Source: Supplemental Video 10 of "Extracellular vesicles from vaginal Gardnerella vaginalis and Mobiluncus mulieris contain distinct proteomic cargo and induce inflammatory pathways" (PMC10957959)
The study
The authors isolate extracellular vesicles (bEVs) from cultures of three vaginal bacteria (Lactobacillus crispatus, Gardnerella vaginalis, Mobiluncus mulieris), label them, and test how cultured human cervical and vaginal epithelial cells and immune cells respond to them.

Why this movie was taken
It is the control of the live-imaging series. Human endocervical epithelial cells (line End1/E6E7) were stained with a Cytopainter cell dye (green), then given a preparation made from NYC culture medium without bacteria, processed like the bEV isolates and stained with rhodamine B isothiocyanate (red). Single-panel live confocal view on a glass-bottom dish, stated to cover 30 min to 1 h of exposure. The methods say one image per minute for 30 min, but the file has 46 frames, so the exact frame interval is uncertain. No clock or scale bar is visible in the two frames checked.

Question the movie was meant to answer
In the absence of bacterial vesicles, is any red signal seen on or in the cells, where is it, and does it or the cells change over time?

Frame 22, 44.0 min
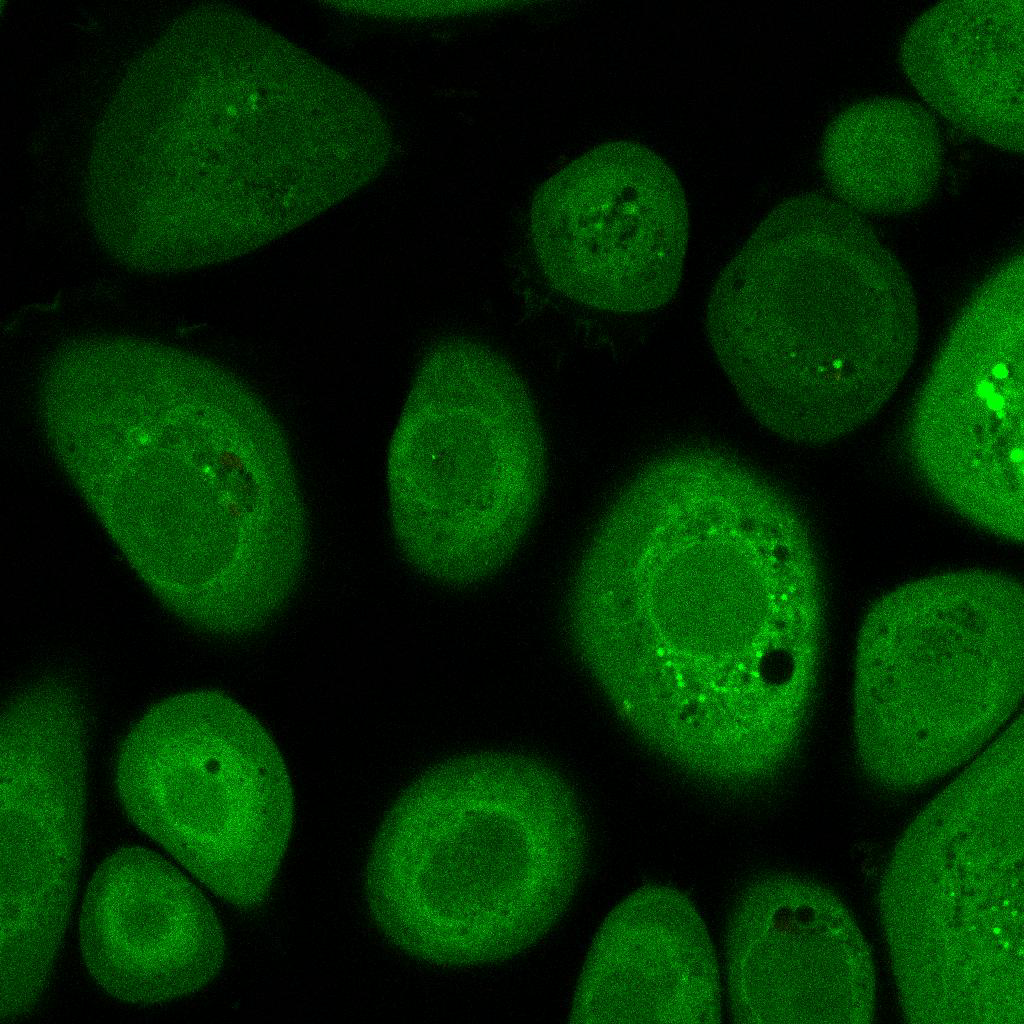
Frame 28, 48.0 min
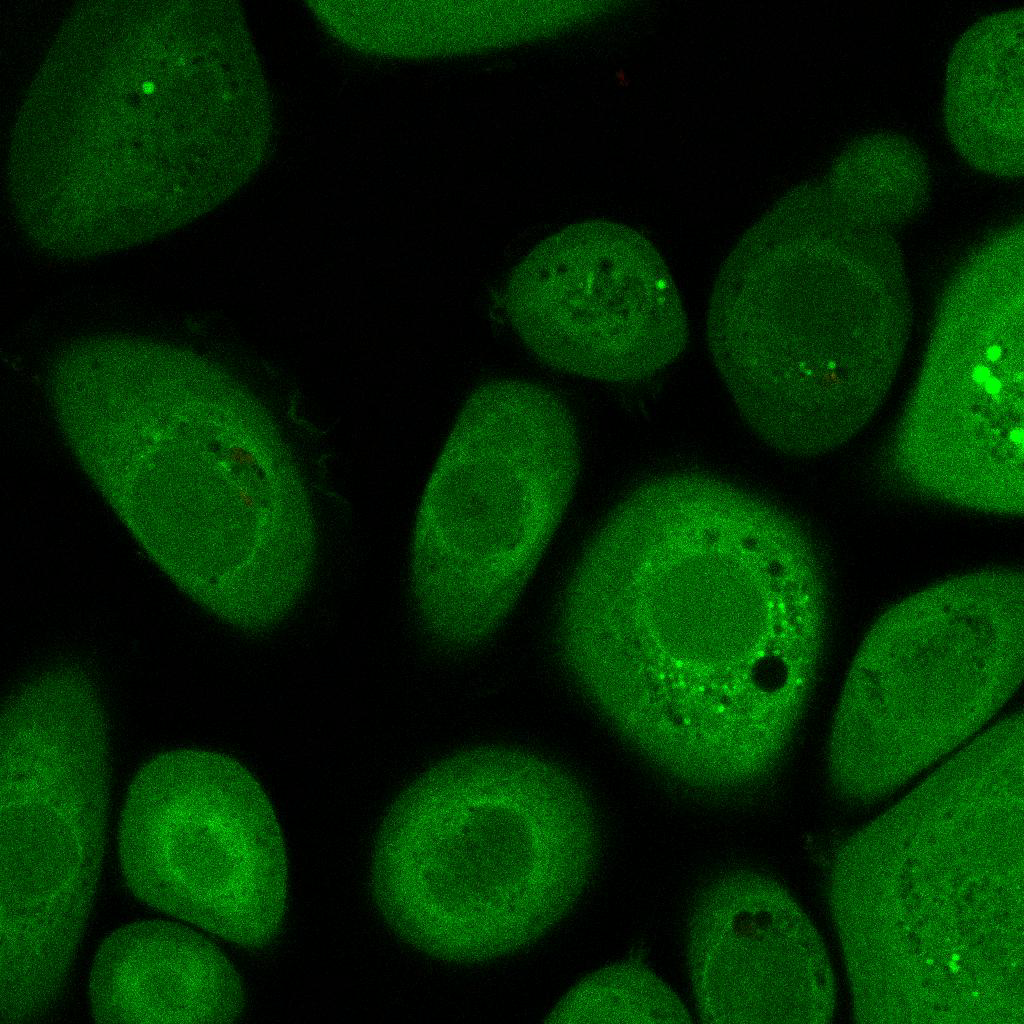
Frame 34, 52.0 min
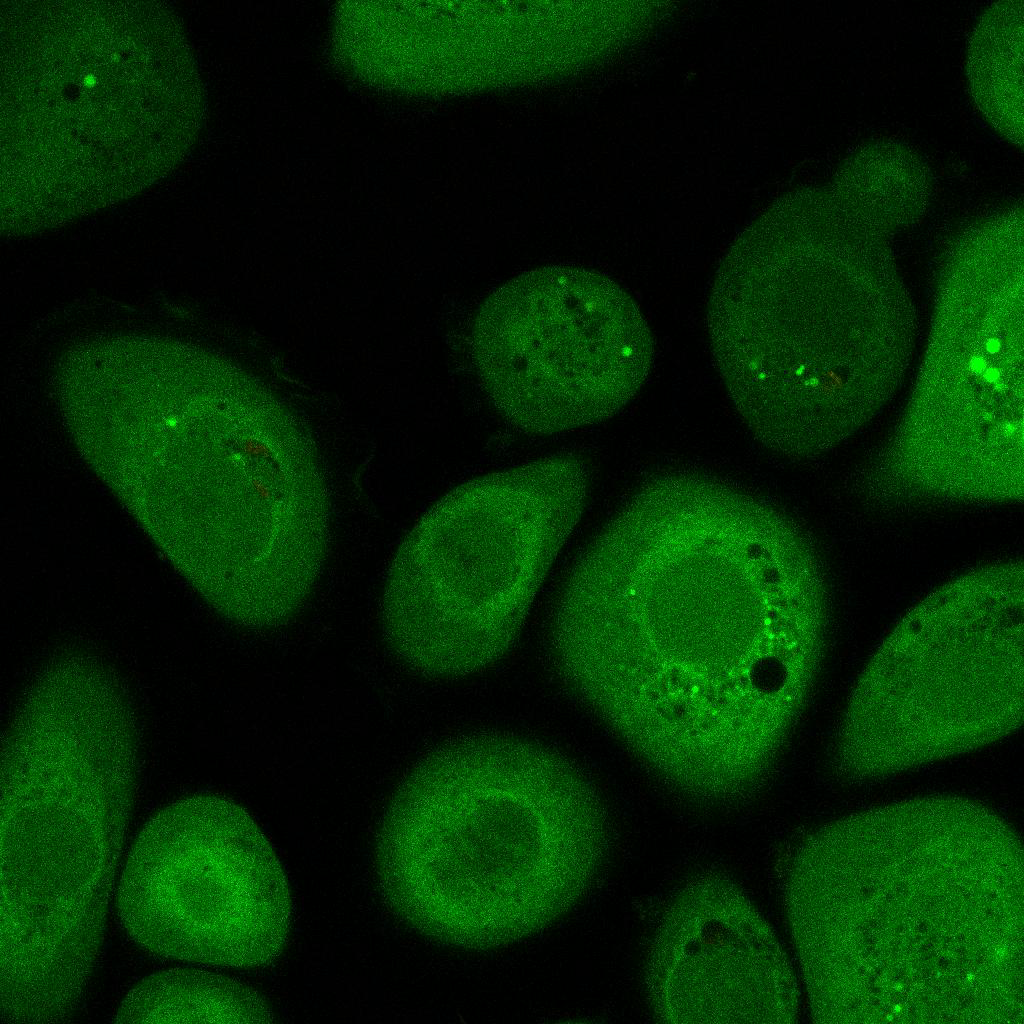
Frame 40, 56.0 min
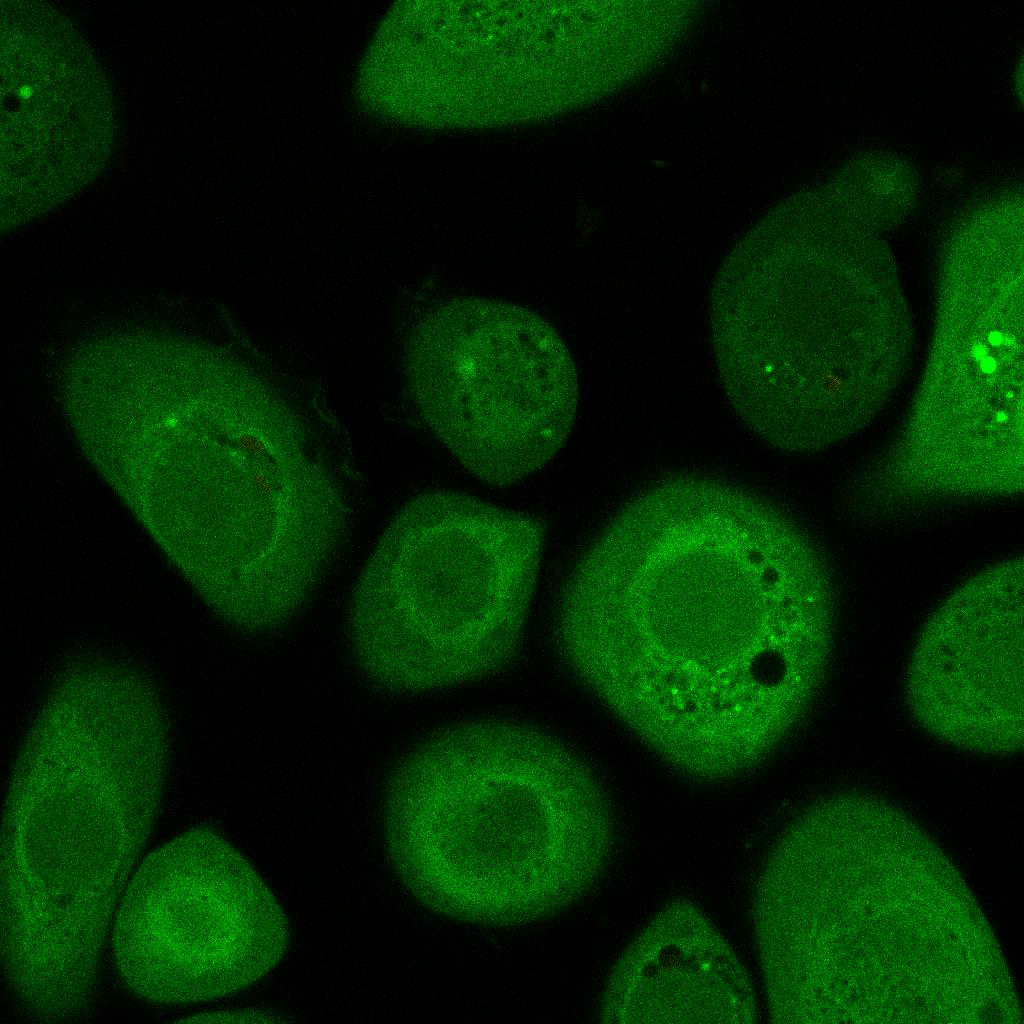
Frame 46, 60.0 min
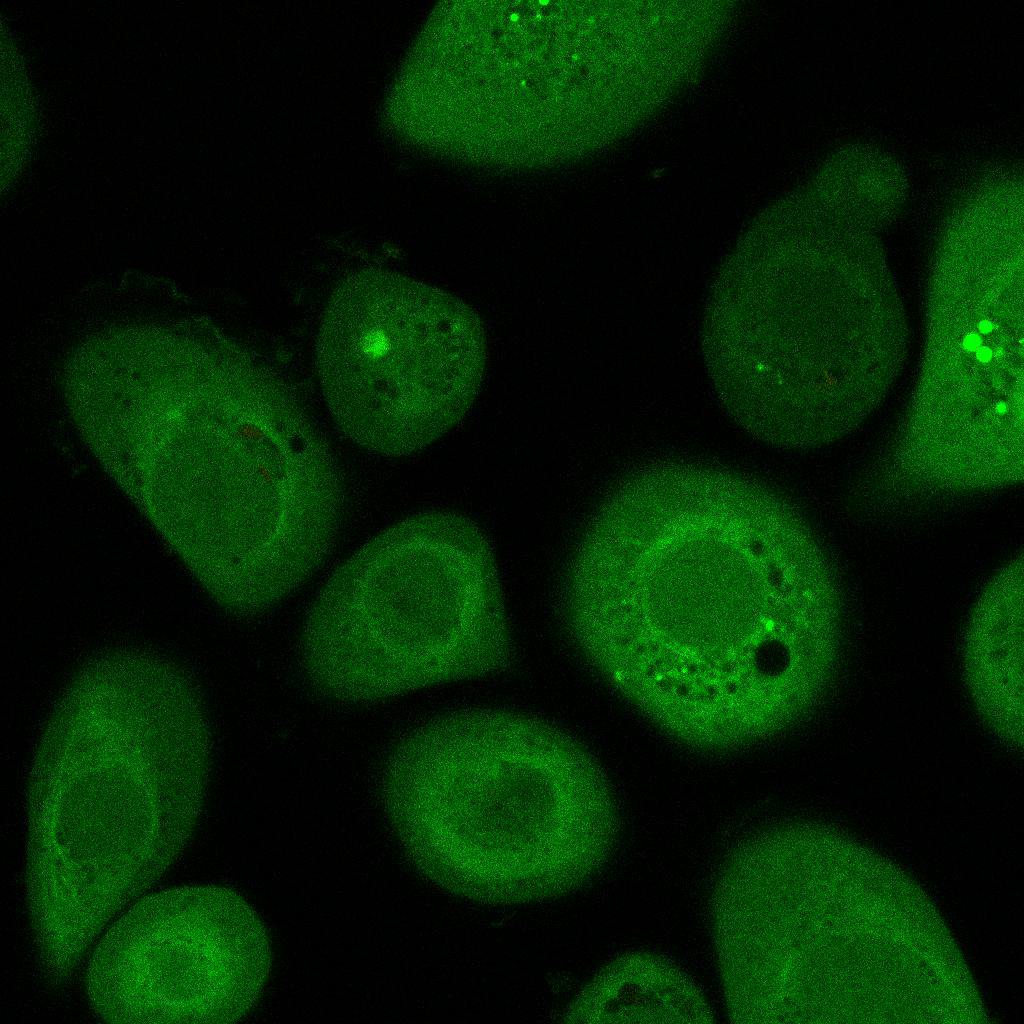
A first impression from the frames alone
Dark vacuoles appear under the ruffling edge: possible macropinosomes without visible rhodamine. Seen: the left cell raises long, wavy ruffles repeatedly but hardly moves. From about 51 min, one or more small dark round compartments appear near that same flank, where earlier frames show little comparable. They look free of rhodamine. Known: ruffles that fold back can trap fluid as macropinosomes, which exclude cytoplasmic dye. Inference: this cell may be spending its protrusions on drinking rather than crawling. If so, the control is informative: bulk fluid uptake proceeds while the medium carries too little dye to show, and the older perinuclear rhodamine patch has another origin. Existing vacuoles moving into the section are the main alternative.

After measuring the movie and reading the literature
A ruffling cell may be gulping fluid
In a control movie with no bacterial vesicles, five dye-free spots, about half a micrometre to one micrometre wide where measurable, appeared just inside the ruffling side of one human cervical cell, and two of the five followed a visible membrane fold at the same place, which fits ordinary fluid drinking but does not prove it.

The decisive tests for fluid uptake (a fluid tracer, a membrane or actin label, an inhibitor, a z-stack) cannot be run on this one-plane movie with frames 40-60 s apart. What follows is therefore morphology in one cell.

Seen: five dark spots or groups of spots appear just inside the upper-right flank of the large left cell, at f29-30, f32-33, f36-38, f39 and f40-46. Four detections are 8-12 noise SD below the cytoplasm; others are weaker or rest on fits and eye. Fitted widths are about 0.5-0.9 um on the paper's scale bar. The first are earlier than the stated 51 min, and weak candidates at f12 and f17 mean the flank was not wholly empty before.

In 2 of 5 events a fold precedes the spot locally: a closed ring outside the flank at f35, then paired spots inside and a deeper one by f38; and a pocket beneath a ruffle at f40, then a round vacuole that lasts to f46. In 3 of 5 no precursor is seen. Ruffle area on this flank is highest in the period of the events, though low near two of them. A large vacuole in another cell shows steady focus.

Inferred: macropinocytosis, about 65%. The main rival, 20%, is existing vacuoles entering the section; dark spots on the non-ruffling side and short lifetimes keep it alive. Two other ruffling cells and five other movies, sampled only, gave no clear repeat.

The wider interpretation fares worse. The cell does crawl: its centroid moves about 4.7 um and its red patch 6.5 um toward the ruffles, while another cell goes the other way. Lack of red in the vacuoles does not show exclusion, because the medium has no measurable red either; that agrees with the reader's view that the medium carries too little dye. The red patch predates these vacuoles, but its origin is untested.

The paper's text, Fig. 3 and Supplementary Fig. 2 do not report ruffles or vacuoles. Supplementary Fig. 2 labels this field ectocervical while the legend says endocervical, so the cell line is uncertain. The nearest paper opened, PMC8590015, already shows short-lived ruffle-derived vacuoles in epithelial cells. What remains new is the cell type and the no-vesicle setting, in one cell.

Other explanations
1. Existing vacuoles moving into the section: about 20%. For: small dark spots elsewhere from early frames, spots on the far side at f42-46, 1-2 frame lifetimes, 3 of 5 events without a precursor. Against: steady focus gauge in another cell, which cannot exclude movement within this cell; the f35-38 and f40-41 sequences.
2. Unsealed folds or cups cut by the section: about 12%. For: short-lived spots at the edge; collapsing cups are known. Against: the f41-46 vacuole stays round inside the cell for six frames.
3. Lipid droplets or swollen endosomes, for instance from light stress: about 3%. For: a perinuclear vacuole grows without visible ruffles in Video 1. Against: place and timing here.
4. Noise or compression: excluded for the four 8-12 SD detections, not for the weakest spots.

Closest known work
Nearest, opened: PMC8590015 (passages). Same: epithelial RPE1 cells, and HeLa, make short-lived edge vacuoles from ruffles; about 40% mature, the rest collapse. Differs: growth factor and dextran for uptake assays, labelled probes; unstimulated cells formed few and small ones.
PMC8355319 (opened, passages). Same: ruffle collision or fold-back gives repeated macropinosomes in one region. Differs: macrophages, 3D, membrane and PI3K probes.
PMC4472846 (opened, passages): HEK293 dextran assay, serum-fed cells make macropinosomes; size range 0.2-5 um. Differs: fixed after a pulse, not followed from ruffles.
Not opened, openings only: PMC9012786, PMC4689489, PMC4453128, PMC7463864.
Left as new: only the cell type (immortalised cervical line, endo- or ectocervical uncertain) and the no-vesicle setting, in one cell. Searches returned no direct live report in End1, Ect1 or VK2; the search was limited.

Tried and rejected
Sato ridge index of ruffles: noise-dominated, front and rear nearly equal, discarded; replaced by a band-pass component area, chosen after the first failed. First cell mask merged with a neighbour in f1-5, so those frames were dropped. Gaussian fits to the f36-37 pair failed. Detector misses spots near the edge. No frame-by-frame or permutation test of ruffle-vacuole association was done; with five hand-picked events it would have little power. Focus jump, saturation and duplicate frames checked and not the cause. Neighbour contact at f44-46: the events began before it. 'Drinking rather than crawling' rejected. My earlier wording that no flank spot precedes f25 was withdrawn because a check lists weak ones at f12 and f17.

